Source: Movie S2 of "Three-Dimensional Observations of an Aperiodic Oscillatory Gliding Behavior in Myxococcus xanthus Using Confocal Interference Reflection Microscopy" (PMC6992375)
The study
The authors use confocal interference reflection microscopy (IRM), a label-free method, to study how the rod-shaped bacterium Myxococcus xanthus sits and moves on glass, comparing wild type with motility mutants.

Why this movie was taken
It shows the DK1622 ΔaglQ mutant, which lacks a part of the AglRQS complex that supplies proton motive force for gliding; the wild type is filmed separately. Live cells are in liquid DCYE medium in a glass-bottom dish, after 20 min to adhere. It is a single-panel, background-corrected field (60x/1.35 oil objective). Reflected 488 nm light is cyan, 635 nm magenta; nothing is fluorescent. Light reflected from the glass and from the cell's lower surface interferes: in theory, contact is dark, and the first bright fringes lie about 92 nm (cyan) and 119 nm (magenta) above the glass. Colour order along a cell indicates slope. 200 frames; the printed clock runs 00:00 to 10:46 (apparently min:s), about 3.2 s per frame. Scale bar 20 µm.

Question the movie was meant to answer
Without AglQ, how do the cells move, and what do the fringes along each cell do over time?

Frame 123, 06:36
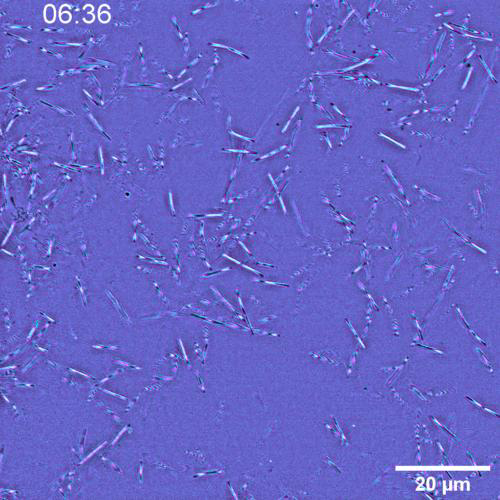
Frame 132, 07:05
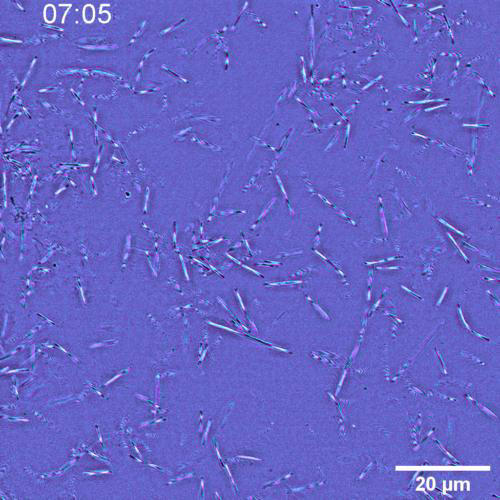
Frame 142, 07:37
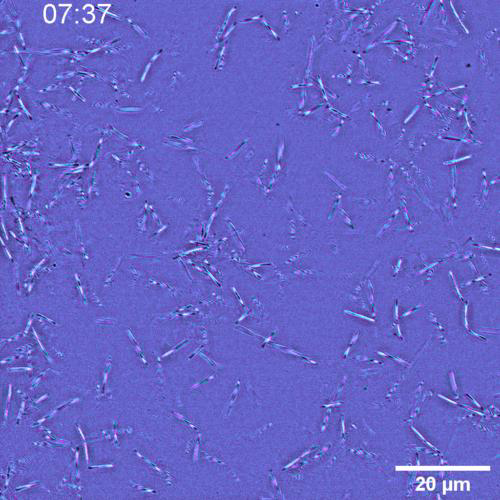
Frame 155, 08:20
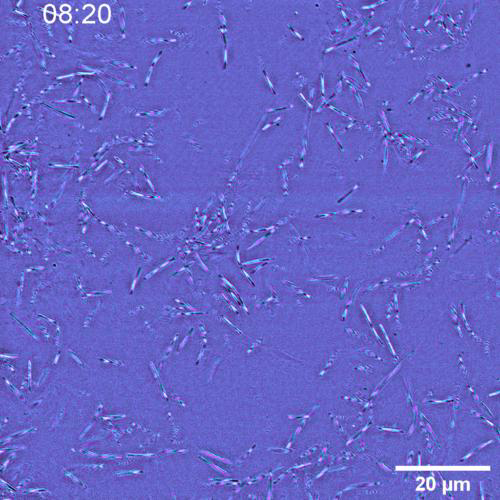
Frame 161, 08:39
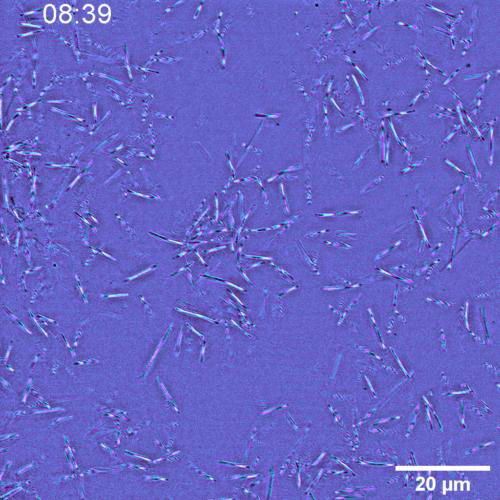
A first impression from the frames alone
Two successive files of rods use almost the same line across bare glass, in the same direction. Seen: a joined file lies and slides outward along this line from about 06:26 to 07:37 and is lost by 07:44. About a minute later a file with similar orientation appears, with its outer end close to where the first ended, and creeps outward until about 10:26. The glass on either side stays nearly empty. Established: M. xanthus pili bind surface polysaccharide and cells can follow deposited trails. Inference: either material laid down by the first file guides or holds the second, or the same file lifted above the near-glass zone and came down again. Both are informative: trail memory without the gliding motor, or a hidden file that stays intact while invisible to IRM. The second file's creep, about 6-9 µm/min in the notes, is slower than most runs.

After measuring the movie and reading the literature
One bacterial file lifts, then lands again
What looked like two rows of bacteria using the same path across bare glass is most likely one row that rose off the glass for about a minute, stayed faintly visible, and settled back where it had left.

The first reader saw a file of rods run out over bare glass, vanish, and be followed a minute later by a second file on the same line. First, the limits: this is one event in one movie, height is uncalibrated, nothing images the file overhead, and no trail was stained.

The line and timing are right; the vanishing is not. The file fades between frames 142 and 143 and is bright again at 162. With contrast stretched, a faint outline stays on the line in most frames between. Outer-strip contrast is 47-67 before, a median of 15 in the gap and 45-60 after; before any file it was 8.0 ± 0.8, and 18 of 19 gap frames exceed that period's maximum. With all angles allowed, the residue points along the file in 13 of 19 gap frames, against 3 of 38 bare patches and 4 of 28 earlier frames. The tip returns within about 0.5 µm. Neighbours and whole-frame contrast do not change, so focus is not the cause. Against: frame 161 shows nothing, 6 of 19 frames fail the angle test, and the faint tip reads short in about 145-152.

The best reading is one file that rose and settled, the reader's own second alternative. Trail memory is not needed. A crude field-wide test also found no excess of same-angle returns in mutant or wild type, though it cannot exclude rare trail use.

The file advanced about 10 µm/min before, 6.7 after and 0.5 µm net across the ~64 s gap. A pause while raised is consistent with this, but it is one case, and the tip may have drawn back and returned. It resembles pilus-tethered cells that stop moving sideways while standing (PMC4731782).

The cause is untested. A short rod crosses at 142 and is gone at 161, as if propping the file. But about five later dimmings of this file have no such rod, and another rod lay against the file earlier without lifting it. I give propping about one in five.

The source paper reports fluctuating adhesion and shorter adherence in ΔaglQ, but I found no description of a whole file lifting and landing. I saw no clean case in wild type S1 (0 of 1 usable movies); S3 and S4 are almost empty. The lesson is modest: fading in IRM is not departure, so tracks ended at a fade could be cut short (inference).

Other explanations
1. A second file following a trail of the first (about 4%). For: same line and direction; trail following is known. Against: the line was not clearly vacated except in frame 161, and the file returns at full length at once. Field-wide, vanished rods were not replaced more often at the same than at rotated angles (12-frame gap: 836 against 1031; wild type 428 against 458), and returning sites had a brighter residue (33 against 18.5). That test is crude and crowd-dominated; it cannot exclude rare trail use. No trail stain exists.
2. A different file by chance (about 2%): tip, angle and length would have to coincide, and the residue is unexplained.
3. Focus, scan or processing fault (about 1%): neighbours and frame contrast unchanged.
4. The residue is slime, not cells (about 1%): it flickers and shifts from frame to frame; the authors expect slime to be invisible in IRM.
Cause of the lift, all inferred. (a) A short rod props the file up (about 20%): a rod near the line from about 117 swings to it at 139-141, crosses at 142, file fades at 143, rod mostly present to 160, gone 161, file back 162. Against: 1 of about 6 dimmings of this file has such a rod across its middle; the 5 later ones do not; and another rod lay against the inner part in about frames 118-138 without a lift. (b) Pilus recoil, pull by the crowd, or weak adhesion of the mutant (about 80% together), not separable here.

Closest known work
PMC6992375 (source, opened; nearest): same strain and method; fluctuating adhesion and shorter adherence in ΔaglQ. What is left as new is small: a whole joined file, not a single cell, losing most contrast for about 1 min and returning in place.
PMC4731782 (opened by passages): M. xanthus cells tethered by pili stand up and generally stop moving sideways; EPS favours flat adhesion. Same: loss of flat contact with a pause. Differs: single vertical cells in methylcellulose on polystyrene.
PMC4881031 (opened by passages): trail following by furrows and matrix on solidified medium. Precedent for the trail reading, which is not supported here.
PMC4880591, PMC3721248 (search openings only): slime trails.
Two targeted searches gave no paper on one cell propping a file off glass; a limited search.

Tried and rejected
Fixed-axis kymograph: loses the file after frame 181 because it shifts, so its dark band there is not a lift. Straight-segment search: controls included passing cells, so replaced by the strip measure and all-angle test. Automatic tip tracking: fails inside the gap and jumps in places. Automatic vanish-and-return search: candidates not clean. Propping as the leading cause: lowered after a check.

